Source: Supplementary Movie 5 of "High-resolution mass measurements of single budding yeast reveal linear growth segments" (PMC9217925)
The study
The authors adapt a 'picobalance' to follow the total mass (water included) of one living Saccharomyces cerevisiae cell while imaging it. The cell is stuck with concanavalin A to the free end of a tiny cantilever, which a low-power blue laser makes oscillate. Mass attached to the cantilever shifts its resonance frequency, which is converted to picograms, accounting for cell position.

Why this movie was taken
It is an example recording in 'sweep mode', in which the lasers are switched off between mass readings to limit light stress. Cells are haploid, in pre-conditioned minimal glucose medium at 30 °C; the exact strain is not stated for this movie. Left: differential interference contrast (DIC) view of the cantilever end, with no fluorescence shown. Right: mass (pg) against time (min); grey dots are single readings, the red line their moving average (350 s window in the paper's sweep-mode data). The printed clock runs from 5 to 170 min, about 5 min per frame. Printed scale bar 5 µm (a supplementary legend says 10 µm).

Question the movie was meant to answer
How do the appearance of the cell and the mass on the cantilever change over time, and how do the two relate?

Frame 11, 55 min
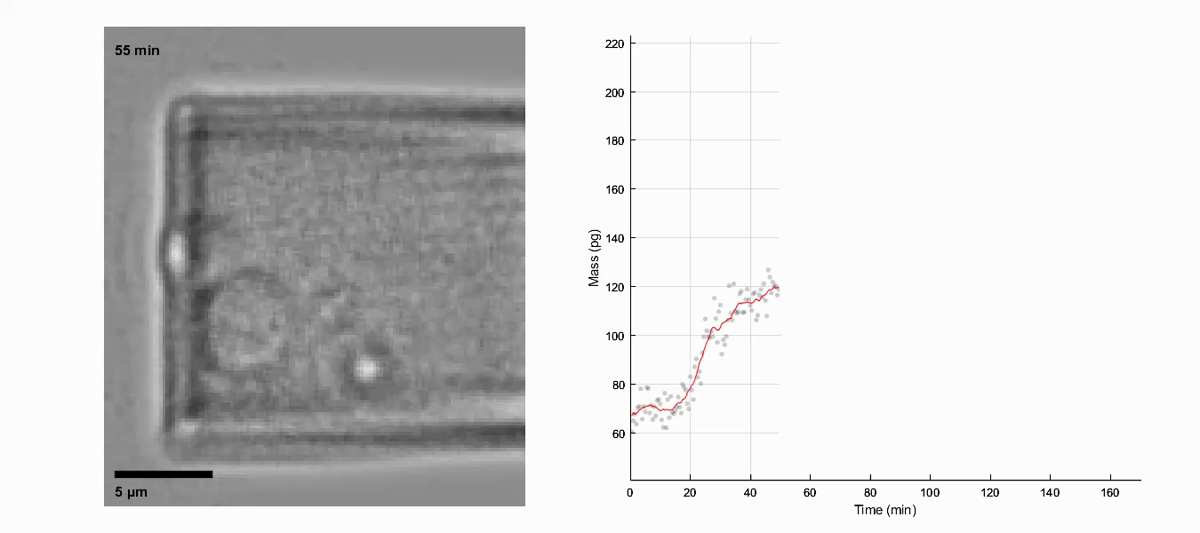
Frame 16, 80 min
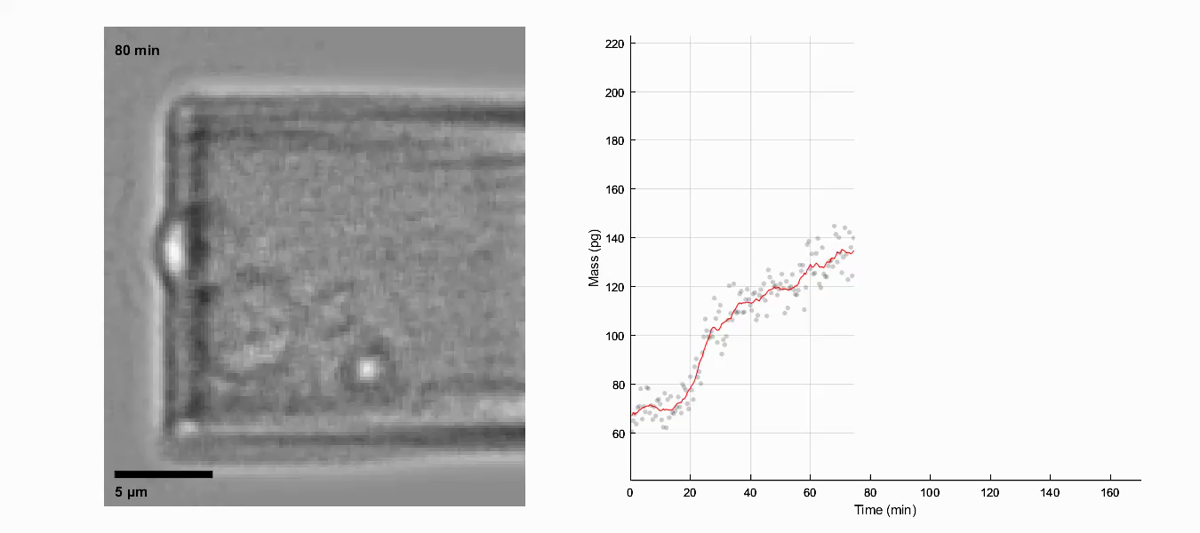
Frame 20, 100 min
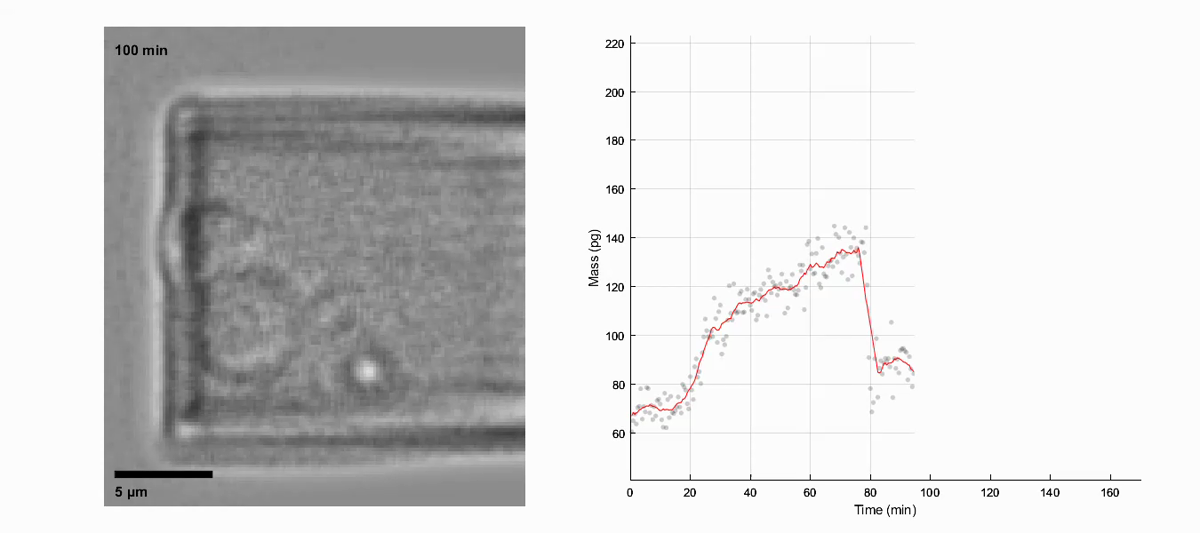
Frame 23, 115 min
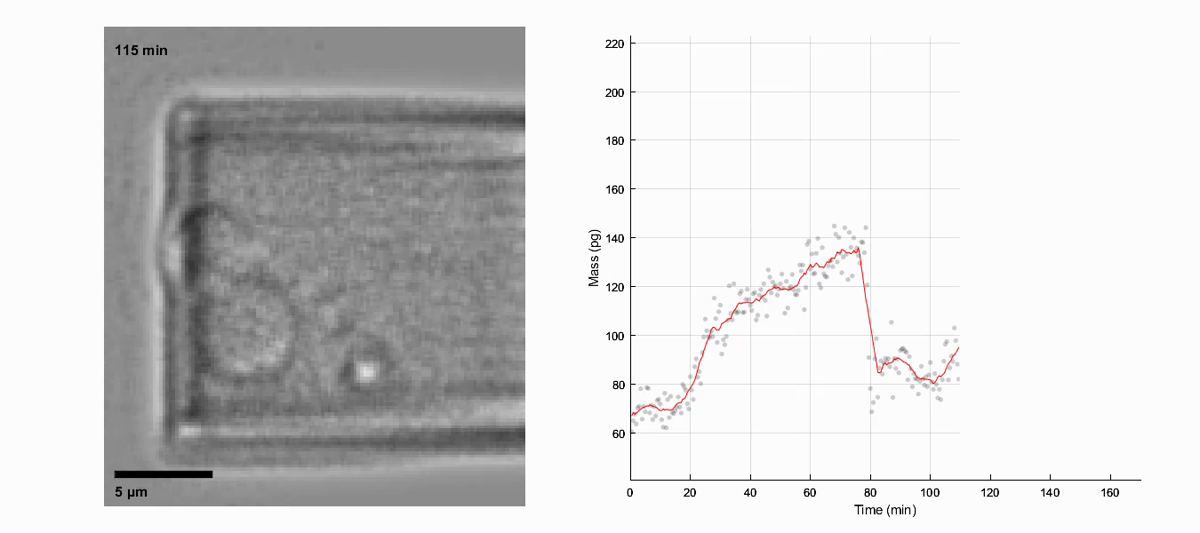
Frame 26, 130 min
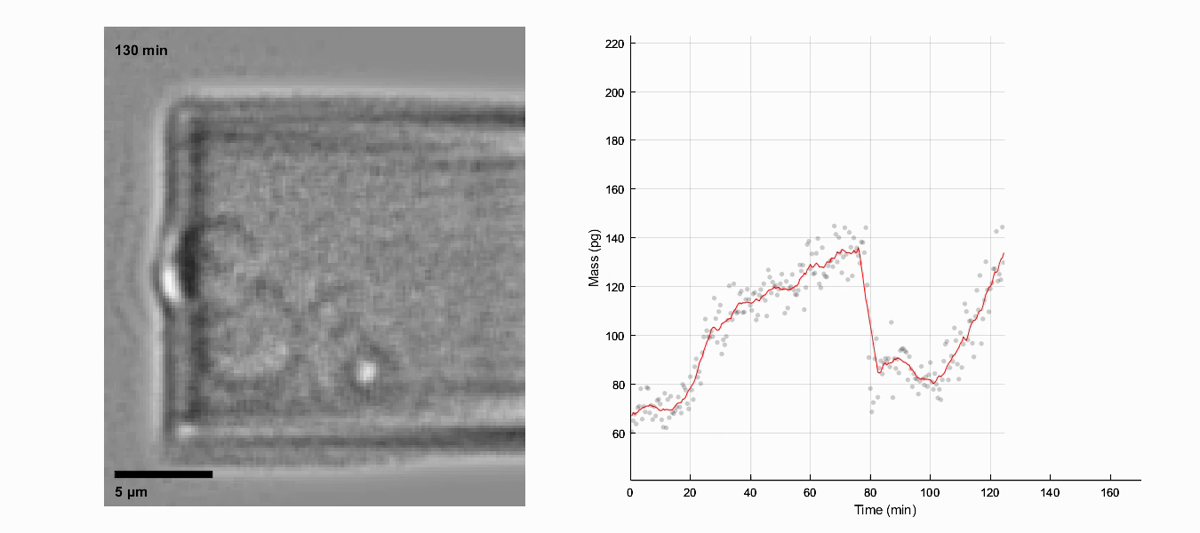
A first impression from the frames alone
The balance stops weighing a daughter that is still in view. The average falls from about 135 to 85 pg within minutes. In the same frame interval the daughter's rim jumps about 0.9 µm outward, and the daughter then swings back beside the mother. The lost mass is near that of the daughter, and the remainder is near that of the mother alone, so neither lysis nor the daughter leaving fits. Loss of rigid coupling at the mother-daughter junction is the simplest inference. If so, the mass trace is also a sensor of how firmly two cells are joined and could time separation. Septum digestion is known to free yeast daughters, but no septum is resolved here.

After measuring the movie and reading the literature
Yeast scale loses a daughter still in view
In one recording, when a new yeast daughter shifted outward beside its mother, the tiny scale lost about 50 of 135 picograms within minutes although a daughter-sized body stayed in view, an event the authors already describe as the daughter losing its attachment.

What cannot be tested comes first. The movie carries no resonance amplitude, phase or quality factor, no neck marker and no separation mutant, so why the scale lost mass is inferred. The event is one drop in one recording.

The yeast cell buds over the free edge of the cantilever. Around the expected time of division the scale abruptly reads less. The first reader's observation holds. The average falls by 50 pg, from 134.6 to 84.6 pg; single readings step from a mean of 132.6 to 86.0 pg within a few minutes near 80 min. In the same interval the daughter's rim jumps 19 pixels, close to 1 µm, outward, then swings back over three frames. The cantilever does not move. A body overhangs the edge in the frames after the drop, and contrast beside the mother stays well above empty areas, where the same measure is low before the bud exists. Against the reading that this is the same daughter, its texture no longer matches the pre-drop pattern from frame 20 on. Same-cell identity rests on position and size.

The best explanation is mechanical: the daughter stopped being carried rigidly by the vibrating beam. Outward displacement alone should slightly raise the reading, and lysis does not fit intact outlines. Which link failed is not shown. The first reader chose the mother-daughter junction; the daughter may equally have come off the concanavalin A surface. A measurement that counts against a simple rule is Movie 2: a daughter shifts abruptly to the edge and the reading rises by about 20-30 pg. None of five other movies shows a comparable drop.

The source paper already reports the event. Its text says daughters recurrently detached partially or fully after cytokinesis, giving a mass drop, and cites this movie. Supplementary Fig. 5 plots it, with the bulge protruding in its 80-min panel, and says the bud loses attachment to the cantilever. Fig. 3b shows a second case. The review file concedes that the contribution of a partly detached daughter is unknown. What is left as new is small: a daughter-sized body remains after the drop, which suits 'partial' detachment better than the caption's 'loss of the daughter cell'. Apparent mass loss from weaker cell-sensor contact at division is published for mammalian cells, and label-free timing of yeast daughter removal exists by impedance.

The later steep rise could include recoupling, but the first bud's rise was as steep, so this is not shown. The finding is real, already in the source paper and explained in outline there: low interest as a lead.

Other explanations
1) Daughter fully lost, then a new bud (wording of the Supplementary Fig. 5 caption). For: the mass nears the starting value, the on-cantilever pattern changes between frames 19 and 20, and texture does not tie the later body to the first daughter. Against: a body overhangs in frames 18-19 with the mass already low, and a daughter-sized rim is present at frames 20-23; a new bud could not reach that size in one 5-min gap. Loss after the mass drop, with replacement by another cell, is not excluded. About 12%.
2) Lever-arm/position error: mass uses a manually measured cell position. Against: moving 1 µm outward on a 60-70 µm cantilever should raise the reading by a few percent of the daughter's mass; wrong sign and size (inference). About 2%.
3) Laser, focus or calibration shift. Against: cantilever registers to 0.1 px, outside brightness is flat, and the step coincides with the rim jump. Raw resonance data are not supplied. About 4%.
4) Lysis or water loss. Against: mother outline unchanged, daughter rim complete. About 2%.

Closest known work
Nearest: PMC9217925 (source, opened): same recording, same drop, same general cause. Left as new: only that a daughter-sized body remains in view after the drop, contrary to the caption's 'loss of the daughter cell'. PMC7393350 (opened): resonant sensors with adherent HT-29/MCF-7 cells show a sharp drop in apparent mass at division, ascribed to reduced contact area and inertial loading, with recovery; same principle, but mammalian cells and cell-substrate contact. PMC8579017 (opened): electrical impedance detects the moment a yeast daughter leaves its mother; same aim, different signal, daughters washed away by flow. PMC5697875 (opening only): yeast dry mass on a cantilever depends on cell position. PMC6481704 (opening only): viscoelastic loss of adherent cells on resonators.

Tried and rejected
Drift or splice: rejected by registration. First dot extraction contaminated by axis pixels; redone. First daughter-zone measure reused its own baseline frames; redone leave-one-out with three control zones. Identity of the later body by texture: did not establish it. Same drop in five other movies: none. Any daughter movement as a cause of mass loss: contradicted by Movie 2. Steep later rise as proof of recoupling: rejected, the first bud's rise is as steep. Cell masses from outlines: not pursued, because rims overlap the cantilever edge.

